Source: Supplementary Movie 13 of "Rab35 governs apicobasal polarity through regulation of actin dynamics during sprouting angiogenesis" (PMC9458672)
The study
The authors use cultured human umbilical vein endothelial cells (HUVECs), 3D sprouts and zebrafish to ask what Rab35 does during angiogenesis, including how it relates to the actin cytoskeleton and to DENNd1c, a Rab35 guanine exchange factor.

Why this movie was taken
It is the DENNd1c siRNA (knockdown) condition of a release experiment in 2D culture. The cell expresses GFP-Rab35 (green), mCherry-Arp2 (red; Arp2 is a protein of branched actin) and mito-LAMA, an unlabelled GFP-binding nanobody targeted to mitochondria. Mito-LAMA holds GFP-tagged protein at mitochondria until the drug trimethoprim (TMP) is added, which makes it let go. Colours are inferred from the fluorophore names; overlap appears yellow. Single panel, live imaging on a spinning-disk confocal. The printed clock runs from 0 to 590 s over 119 frames, about 5 s apart; the label '+TMP' marks frames after the drug. No scale bar is visible in the frames seen.

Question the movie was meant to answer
In a DENNd1c-knockdown cell, how is GFP-Rab35 distributed relative to Arp2 before and after TMP?

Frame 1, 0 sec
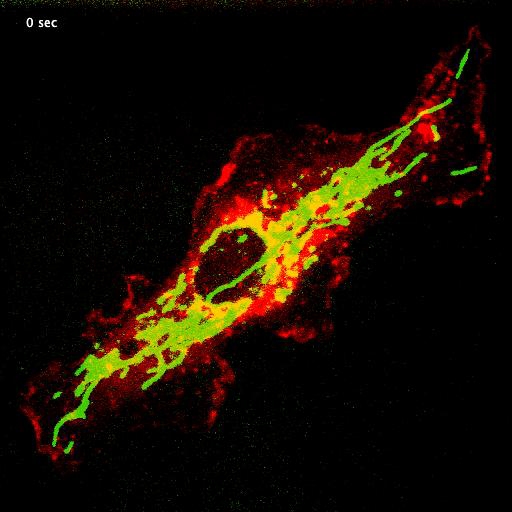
This endothelial cell's GFP-Rab35 is being held on its mitochondria, away from where the GTPase would normally work. Rab35 is known from other cells to cycle between a GDP-bound form and a GTP-bound form that sits on plasma membrane and endosomes, where it influences recycling and actin. DENNd1c is one of the exchange factors that load it with GTP and can itself bind actin, so it could help place Rab35 at actin-rich sites. Arp2 belongs to the Arp2/3 complex, which nucleates the branched actin that pushes lamellipodia outward. TMP should free Rab35 from the nanobody, testing whether it can find Arp2-rich membrane when DENNd1c is depleted.

No drug is on board yet, and the trap looks efficient: Rab35 outlines a mitochondrial network that wraps the nucleus and runs along the cell's long axis, with a few isolated mitochondria near the tips and little signal elsewhere. Arp2 lines patches of the ruffled, lobed margin, consistent with branched actin there, and is also strong around the nucleus. The overlap beside the nucleus probably reflects mitochondria packed into thick, Arp2-rich cytoplasm, rather than Rab35 recruiting Arp2, because peripheral mitochondria carry Rab35 with little Arp2.

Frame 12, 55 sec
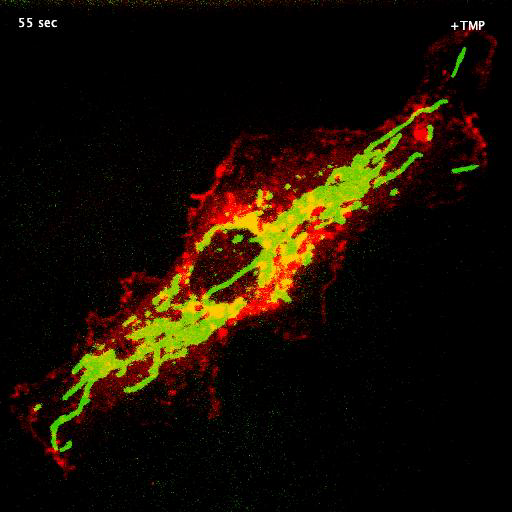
The mitochondrial trap is still holding: TMP has only just been added, and GFP-Rab35 keeps its sharp mitochondrial outline, with no visible rise in the cytosol or along the edge. That fits a drug that must still enter the cell and loosen the nanobody, so this frame says nothing yet about what DENNd1c loss does to Rab35 targeting. The mitochondria themselves bend and shift only slightly.

The actin margin is much livelier. Arp2 spreads outward with the rounded front at one tip and pushes out slightly at the opposite end, while the thick ruffles along the flanks thin or fade and some lobes draw in. Arp2/3 is probably being recruited and lost locally as protrusions start and collapse. Most of this remodelling came before the drug, while Rab35 was trapped, so edge activity does not require a visible Rab35 pool there, although unlabelled endogenous Rab35 could still contribute. Later ruffling alone therefore cannot be credited to Rab35 release.

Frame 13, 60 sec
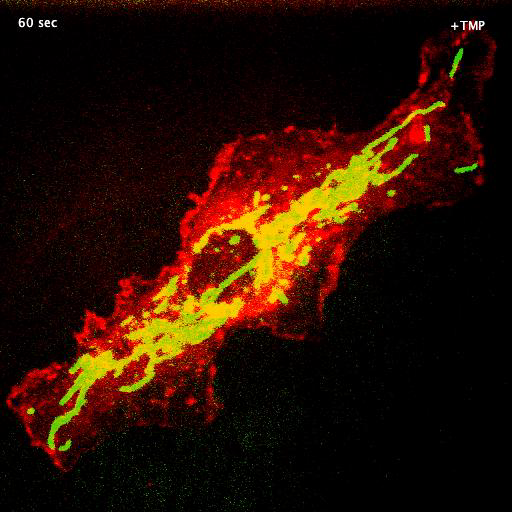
Rab35 is still captured on mitochondria, so the drug has not yet visibly released it: the filaments around the nucleus and the isolated mitochondria near the tips keep their sharp GFP outline, with no clear new Rab35 pool in the cytosol or at the margin.

The sudden Arp2 rise is unlikely to be biology. In one 5 s step the signal climbs by about two thirds over the field, across cytoplasm, nucleus and most of the margin, and faintly outside the cell. The whole cell also shifts sideways in the same step, as if the dish was disturbed when drug went in, so a focus or illumination change fits better than Arp2/3 recruitment, and more real time may have passed than the clock suggests. The greater overlap with mitochondria follows from that rise, since isolated peripheral mitochondria still carry Rab35 with relatively little Arp2.

The brighter signal shows Arp2 along much of the margin, including flank lobes that had looked faint, so thin lamella there had partly escaped detection. The lobes that drew in before the drug are still drawn in, so that retraction was real. Arp2 intensity before and after this step should not be compared directly.

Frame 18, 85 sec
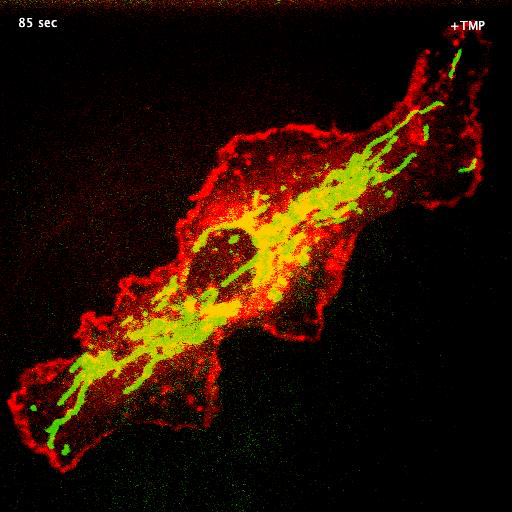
The cell is concentrating Arp2 into a nearly continuous rim. Over 25 s, mostly by 75 s, patchy signal joins up along both flanks and the rounded end, while the cytoplasm and a bright Arp2 body near the narrow tip dim. Unlike the earlier overall rise, this contrast suggests Arp2/3 loading onto branched actin at the edge, although a focus shift toward the thin lamella could contribute. The edge barely advances and the narrow tip draws in slightly, so the new actin is probably feeding ruffles or being offset by retrograde flow.

Rab35 remains mostly trapped on sharp mitochondria, but faint GFP speckle is increasing in the cytoplasm around them and in a flank lobe. This may be the first escaping molecules, though it is close to background noise. Rab35 does not line the Arp2 rim; the one overlap there is a mitochondrion touching the edge. The rim therefore formed without a visible peripheral Rab35 pool, and could reflect a response to drug or medium addition.

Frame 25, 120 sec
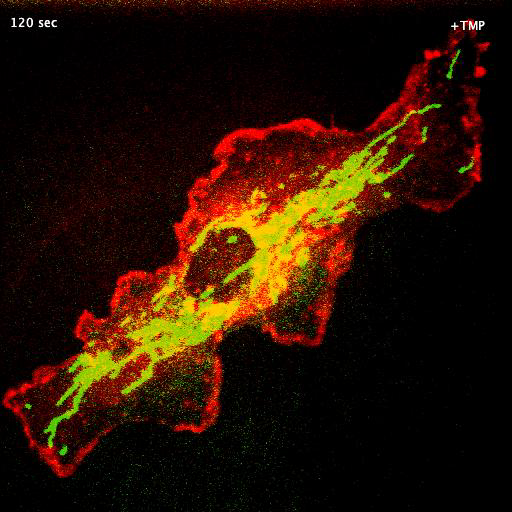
Rab35 is now leaking off the mitochondria and spreading outward from them. The GFP haze builds gradually, first in the cytoplasm beside the mitochondria and the inner part of the broad lamella from about 70 to 80 s, then in the two thin lobes on one flank from about 90 s. The lobes show it most plainly because they hold little Arp2 to mask it, but the rise is at least as large in the thicker cytoplasm. It is greater inside the cell than in the background beyond the edge, which strengthens the earlier suggestion of escape. TMP is probably reaching the nanobody and loosening its grip. Most Rab35 is still held, since the mitochondria remain sharply outlined, although the isolated one near the narrow tip has already lost over a third of its signal.

The freed Rab35 is diffuse. It forms no clear band along the Arp2 rim, so it may be mainly cytosolic; GDP-bound Rab35 is known to be diffuse in the cytoplasm, whereas the GTP-bound form sits on plasma membrane [PMC7450177]. The pool is still too small to judge that.

Arp2 meanwhile thickens along the flank beside the nucleus, where the margin becomes more scalloped, while the rim at the narrow tip breaks into separate clumps. Branched actin is probably being redistributed between local ruffles, with little net advance and no clear Rab35 enrichment at these sites.

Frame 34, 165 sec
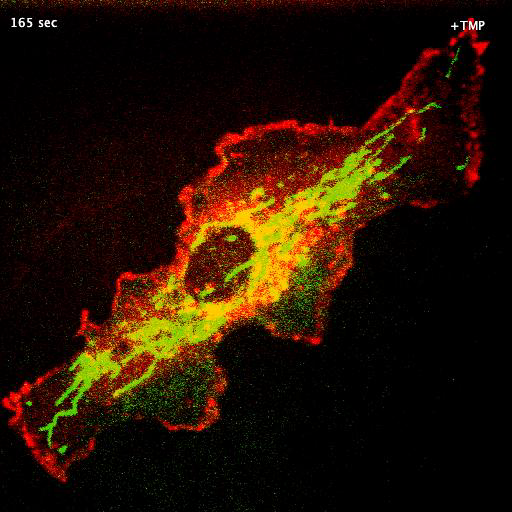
Rab35 keeps moving from mitochondria into the cytoplasm, and the trap now shows clear signs of emptying. The GFP haze gets denser in the two thin flank lobes and in the broad lamella beside the nucleus, and a first trace appears in the rounded end. The isolated mitochondria near the narrow tip become thinner and broken, which fits TMP stripping Rab35 off them, although a slight focus change there could add to this. The crowded network around the nucleus still looks bright, but its brightest part has shrunk by about a quarter since the drug, so it is emptying too; clipping of the signal probably hides more.

The freed Rab35 fills the lobes as a haze that reaches their Arp2 rims at about the level of the lobe interior, without forming a band. This fits a mainly cytosolic or evenly membrane-spread pool, and too little activation without DENNd1c is only one possible reason.

Arp2 meanwhile dims locally. The rims of the smaller lobe and of the flank lobe beside the nucleus lose about a quarter or more of their signal, the narrow tip's rim stays broken into clumps, and one small flank ruffle shrinks to a spike. Elsewhere, including the rounded end, the rim holds, so this is local turnover rather than general disassembly. Rab35 release brings no visible burst of protrusion.

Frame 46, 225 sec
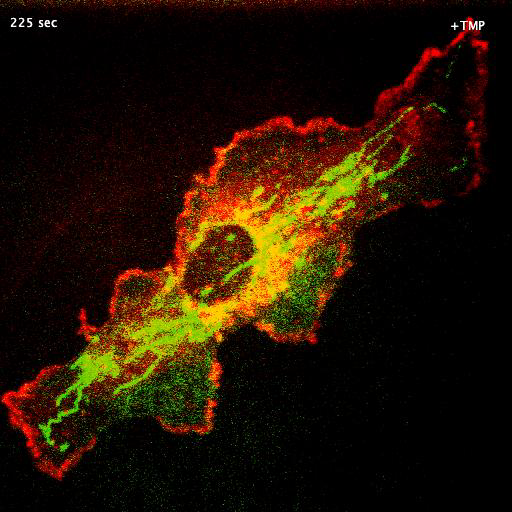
Rab35 is escaping into more of the cell, and some now coincides with Arp2 at the edge. The isolated mitochondria near the narrow tip fade to broken dots, having lost over four fifths of their signal, while the haze fills the thin flank lobes and spreads through the broad lamella. The perinuclear network stays bright, but less of it is near the display limit, so release is substantial and incomplete.

From about 195 s, GFP appears within stretches of the Arp2 rim on the broad lamella and lower flank lobe. In that lobe the rim is now about a fifth brighter for Rab35 than the interior, the first modest enrichment there; in most other stretches the rim only matches or falls below the cytoplasm next to it. Thicker ruffles holding more cytosol could explain this, as could weak membrane binding through residual DENNd1c or another exchange factor. Both tips keep Arp2-rich rims with little Rab35, partly because little has reached them, so enrichment is patchy at best.

Arp2 recovers on the smaller lobe and along parts of the flanks after about 200 s, so bleaching cannot explain much of the earlier local dimming. A small lobe rounds out and a bulge forms beside the narrow tip, but other margins draw in, suggesting local actin turnover rather than general spreading.

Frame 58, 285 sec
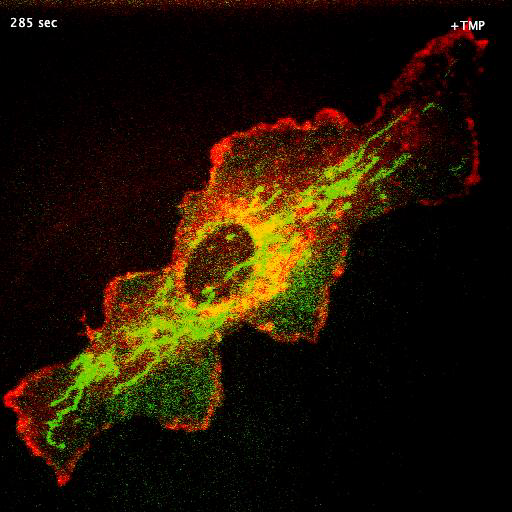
Rab35 keeps draining from mitochondria, and the freed pool now reaches nearly the whole cell except the narrow tip. The haze gets denser in the two thin flank lobes, rises gradually across the broad lamella and the smaller lobe beside it, and is now clear in the rounded end, where only a trace had reached. Mitochondrial strands leading toward the narrow tip look thinner and more broken, while the perinuclear network stays bright, so release continues, but more slowly, and is incomplete.

Branched actin is meanwhile being regrouped. Along the broad lamella, Arp2 gathers into thick clumps at one corner and in a bulge farther along, while the rim nearest the nucleus fades and a notch draws in beside the corner. Arp2 at the narrow tip also thins and fragments.

These strongest Arp2 clumps carry little Rab35, less than the cytoplasm just inside them, and the modest excess in the lower flank lobe's rim is gone by about 270 s even though its Arp2 persists; overlap remains mainly as speckle along thinner rims of haze-filled lobes. This weakens the idea that Arp2-rich ruffles recruit Rab35 and favours incidental overlap with diffuse protein. Limited activation without DENNd1c could produce that, but this cell alone cannot show it. The smaller lobe does advance slightly as its haze rises, but similar protrusion preceded release.

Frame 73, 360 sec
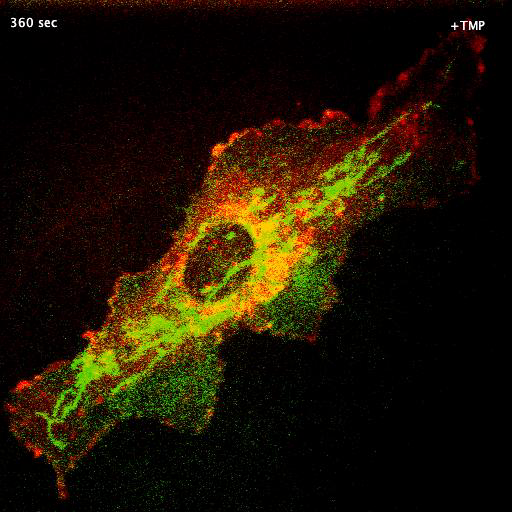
Branched actin is being lost from much of the cell edge, and several protrusions are withdrawing. Mostly after about 320 s, the Arp2 rim breaks into beads or fades around both thin flank lobes, the rounded end and the narrow tip. Edge Arp2 falls by about a quarter in 75 s while the cell body keeps its Arp2 signal, so bleaching of the whole cell does not explain it. The flank lobe beside the nucleus becomes jagged and shrinks by several percent, and the smaller lobe reverses its slight advance, so contraction or retrograde flow is probably outpacing assembly there. Not everything retracts: the margin of the broad lamella nearest the nucleus loses its bumps and straightens without moving inward, a corner of the rounded end narrows into a longer spike, and a bulge persists beside the narrow tip.

Rab35 haze rises only slightly further in the broad lamella and smaller lobe, while bright mitochondria, now emptying much more slowly, show that release is still partial. Rab35 now overlaps the corner Arp2 clump, so my statement that the strongest clumps carry little Rab35 no longer holds there. Local ruffle thickness or residual activation could explain this. Elsewhere, Rab35 fills lobes as their Arp2 rims disappear, so its presence alone does not sustain branched actin here.

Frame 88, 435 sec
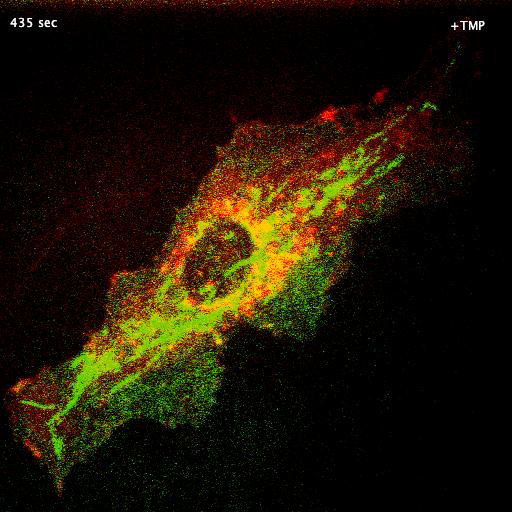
Branched actin is being lost from most of the remaining cell edge, yet the edge mostly stays where it is. Arp2 fades from the narrow tip by about 400 s and from the corner of the broad lamella by 410 to 420 s, leaving a few clumps in and beside the bulge near that tip. Edge Arp2 falls by about a third while the cell body barely changes, and mitochondria near the narrow tip stay visible, so neither bleaching nor gross defocus explains it. The broad lamella largely holds its outline and even creeps outward beside the nucleus, while the flank lobes smooth and draw in slightly, so Arp2 loss does not require immediate retraction; remaining adhesions probably hold the edge.

At the corner, Rab35 overlap strengthens until about 385 s, then fades with Arp2. That fits a transient ruffle concentrating cytosol, although brief Rab35 binding remains possible. Elsewhere Rab35 stays as lobe haze without a peripheral band.

Much Rab35 is still trapped, and it reveals mitochondria remodelling in the rounded end: one branch reaches toward the margin and another toward the spike, probably along microtubules.

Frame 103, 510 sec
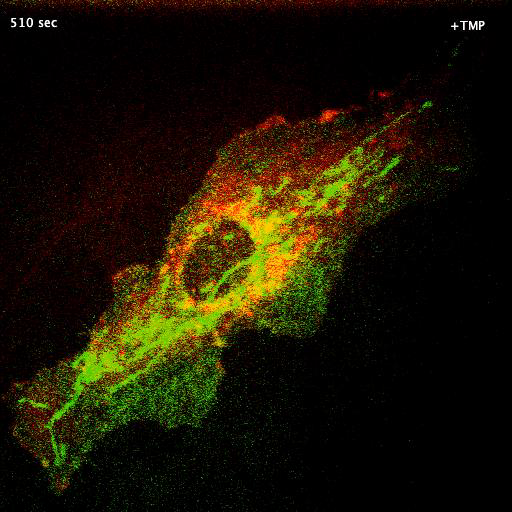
The cell still makes local protrusions despite the loss of most edge Arp2. The smaller lobe becomes a rounded bulge, and a fine Arp2-containing spike at the lamella corner disappears by about 500 s. A new Arp2 clump then builds along the adjoining edge as that edge swells slightly, which fits renewed Arp2/3-driven branching. The margin beside the nucleus smooths but does not advance. Elsewhere actin is still turning over: the rounded end loses its Arp2 clumps, and its long spike shortens to a blunt tip.

Rab35 haze persists in the flank lobes at a nearly steady level and thickens modestly in the broad lamella, but the new Arp2 clump carries little of it. Only the smaller lobe's rim shows speckled overlap, which could be cytosol in a thick edge. Protrusion therefore can restart here without visible Rab35 enrichment. The mitochondria around the nucleus still hold much Rab35, so release remains partial, and weak targeting could partly reflect a limited free pool.

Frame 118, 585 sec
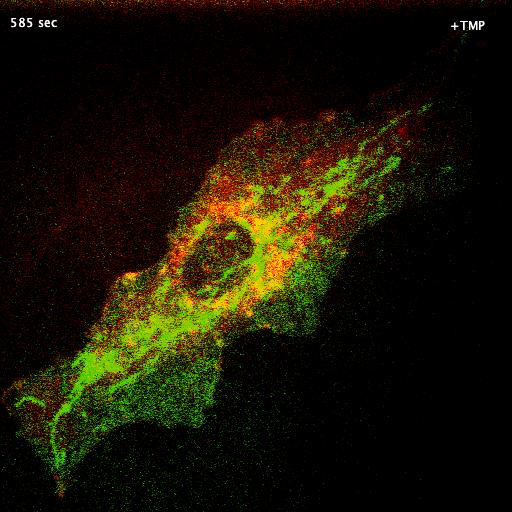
The protrusions that had restarted are failing, so the renewed activity in my last note was brief. The smaller lobe beside the nucleus collapses from a rounded bulge into a blunt corner by about 550 s, the margin beside the nucleus slips slightly inward, and the Arp2 clumps along the broad lamella and toward the narrow tip shift, then mostly fade by 585 s. Retrograde flow or contraction is probably again outpacing branched-actin assembly. The spike at the rounded end sharpens, while mitochondria there straighten toward it or bend into an arc.

As the lobe collapses, its corner concentrates Arp2 together with some Rab35, and the fading lamella clump also briefly shows overlap. Membrane and cytosol compacted into a thick fold could explain this, although weak Rab35 binding remains possible.

Rab35 otherwise stays as lobe haze or on bright perinuclear mitochondria. About nine minutes after TMP, this cell has formed no lasting Rab35 band along its Arp2 edge. That fits poor targeting without DENNd1c but does not show it: in the paper's release movies without knockdown (Supplementary Movies 10 and 12) freed Rab35 is also mostly diffuse, with only local bright spots at Arp2 ruffles.

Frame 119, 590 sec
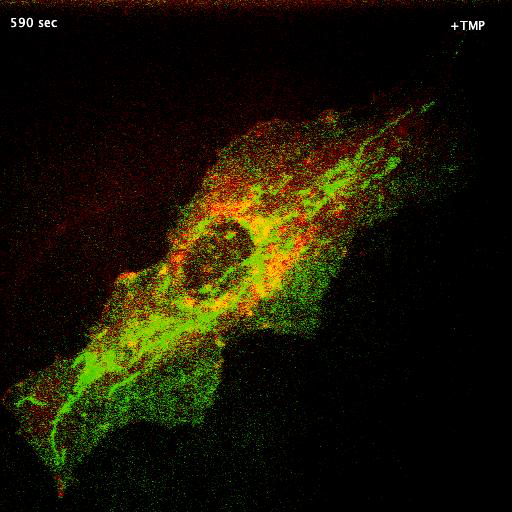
The cell ends the recording in the same partly released state. Five seconds is too short for much Rab35 to move: its haze still fills the flank lobes and the broad lamella, while the mitochondria around the nucleus and in the rounded end stay bright and those toward the narrow tip stay faint. The small curved mitochondrion in the rounded end keeps essentially the same bent shape, with differences no larger than those between other neighbouring moments.

Arp2 persists at the collapsed corner beside the nucleus, but Rab35 overlap there looks weaker than a moment ago. Such a quick change favours detection noise, or incidental overlap in a thick fold, over stable Rab35 binding. Remaining Arp2 along the broad lamella dims a little further, within frame-to-frame variation.

Freed Rab35 therefore never settles into a lasting Arp2-rich band in this DENNd1c-depleted cell. That fits DENNd1c helping Rab35 reach or stay at branched actin, but the paper's non-knockdown release cells show no continuous band either, so this cell alone does not establish it.

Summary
Mito-LAMA holds GFP-Rab35 on mitochondria, and TMP loosens that grip, letting Rab35 distribute while Arp2 reports branched actin. At 0–60 s Rab35 sharply outlines the mitochondria, while the cell already remodels its Arp2-containing edges. At 60 s the Arp2 signal jumps as the cell shifts sideways, an imaging step rather than recruitment. By 85 s Arp2 forms a nearly continuous rim while Rab35 is still mostly trapped. Rab35 haze builds beside the mitochondria from about 70–80 s and in the thin flank lobes from about 90 s, fills both by 225 s, and nearly levels off after about 300 s. An isolated mitochondrion at the narrow tip loses most of its Rab35 by 225 s. The perinuclear network stays bright to the end, although its near-saturated area falls by more than half, so release is substantial but partial. The Arp2 rim dims locally at 165 s, partly recovers after about 200 s, then fades from most margins between 320 and 435 s. Edge Arp2 falls much faster than cell-body Arp2 then, so bleaching is not the main cause. Flank lobes draw in, but the margin beside the nucleus creeps outward, so Arp2 loss does not bring general retraction. Local protrusion near 510 s fails by 585 s.

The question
Before TMP, Rab35 sits on mitochondria and is largely absent from the Arp2 edge (0 s); its overlap with Arp2 near the nucleus probably reflects crowding. After TMP, freed Rab35 spreads as haze through the lobes and lamella (225, 435 and 590 s). At most Arp2-rich edges it only matches or falls below the adjacent cytoplasm. The exceptions are brief: the lower flank lobe's rim is modestly enriched (about 195–255 s), and the lamella corner gains overlap until 385 s. No lasting Arp2-rich band forms. The paper's release cells without knockdown (Supplementary Movies 10 and 12) also show mostly diffuse Rab35, with local bright spots at Arp2 ruffles, and their Arp2 rims fade too. The movie therefore describes the distribution well, but one cell per condition, different release timing, display clipping and partial release leave a DENNd1c effect unproven.

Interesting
Released Rab35 stands out in two thin flank lobes, partly because Arp2 there is weak; its rise near the mitochondria is at least as large. I called it mainly cytosolic, but thin lobes hold little cytosol. GTP-bound Rab35 sits on plasma membrane and GDP-bound Rab35 is diffuse [PMC7450177], so some may coat membrane evenly. Confidence is low, because background is also higher on that side. Releasing inert GFP in the same way, with a membrane marker and TIRF imaging, would separate these.

Arp2 loads onto the rim within about 25 s of TMP addition, before much Rab35 escapes. No such rise follows TMP in Supplementary Movies 10 and 12, so a general drug response is unlikely; a mechanical response to the disturbance at drug addition, or focus, are the remaining guesses. Repeating a vehicle addition in knockdown cells would test this.

Mitochondria extend and bend within the rounded end as its Arp2 rim disappears, seen at 435 and 585 s. Weaker actin flow may let microtubules carry them outward. The movement is fairly certain, the link is a guess; imaging microtubules while inhibiting Arp2/3 or depolymerising microtubules would test it.

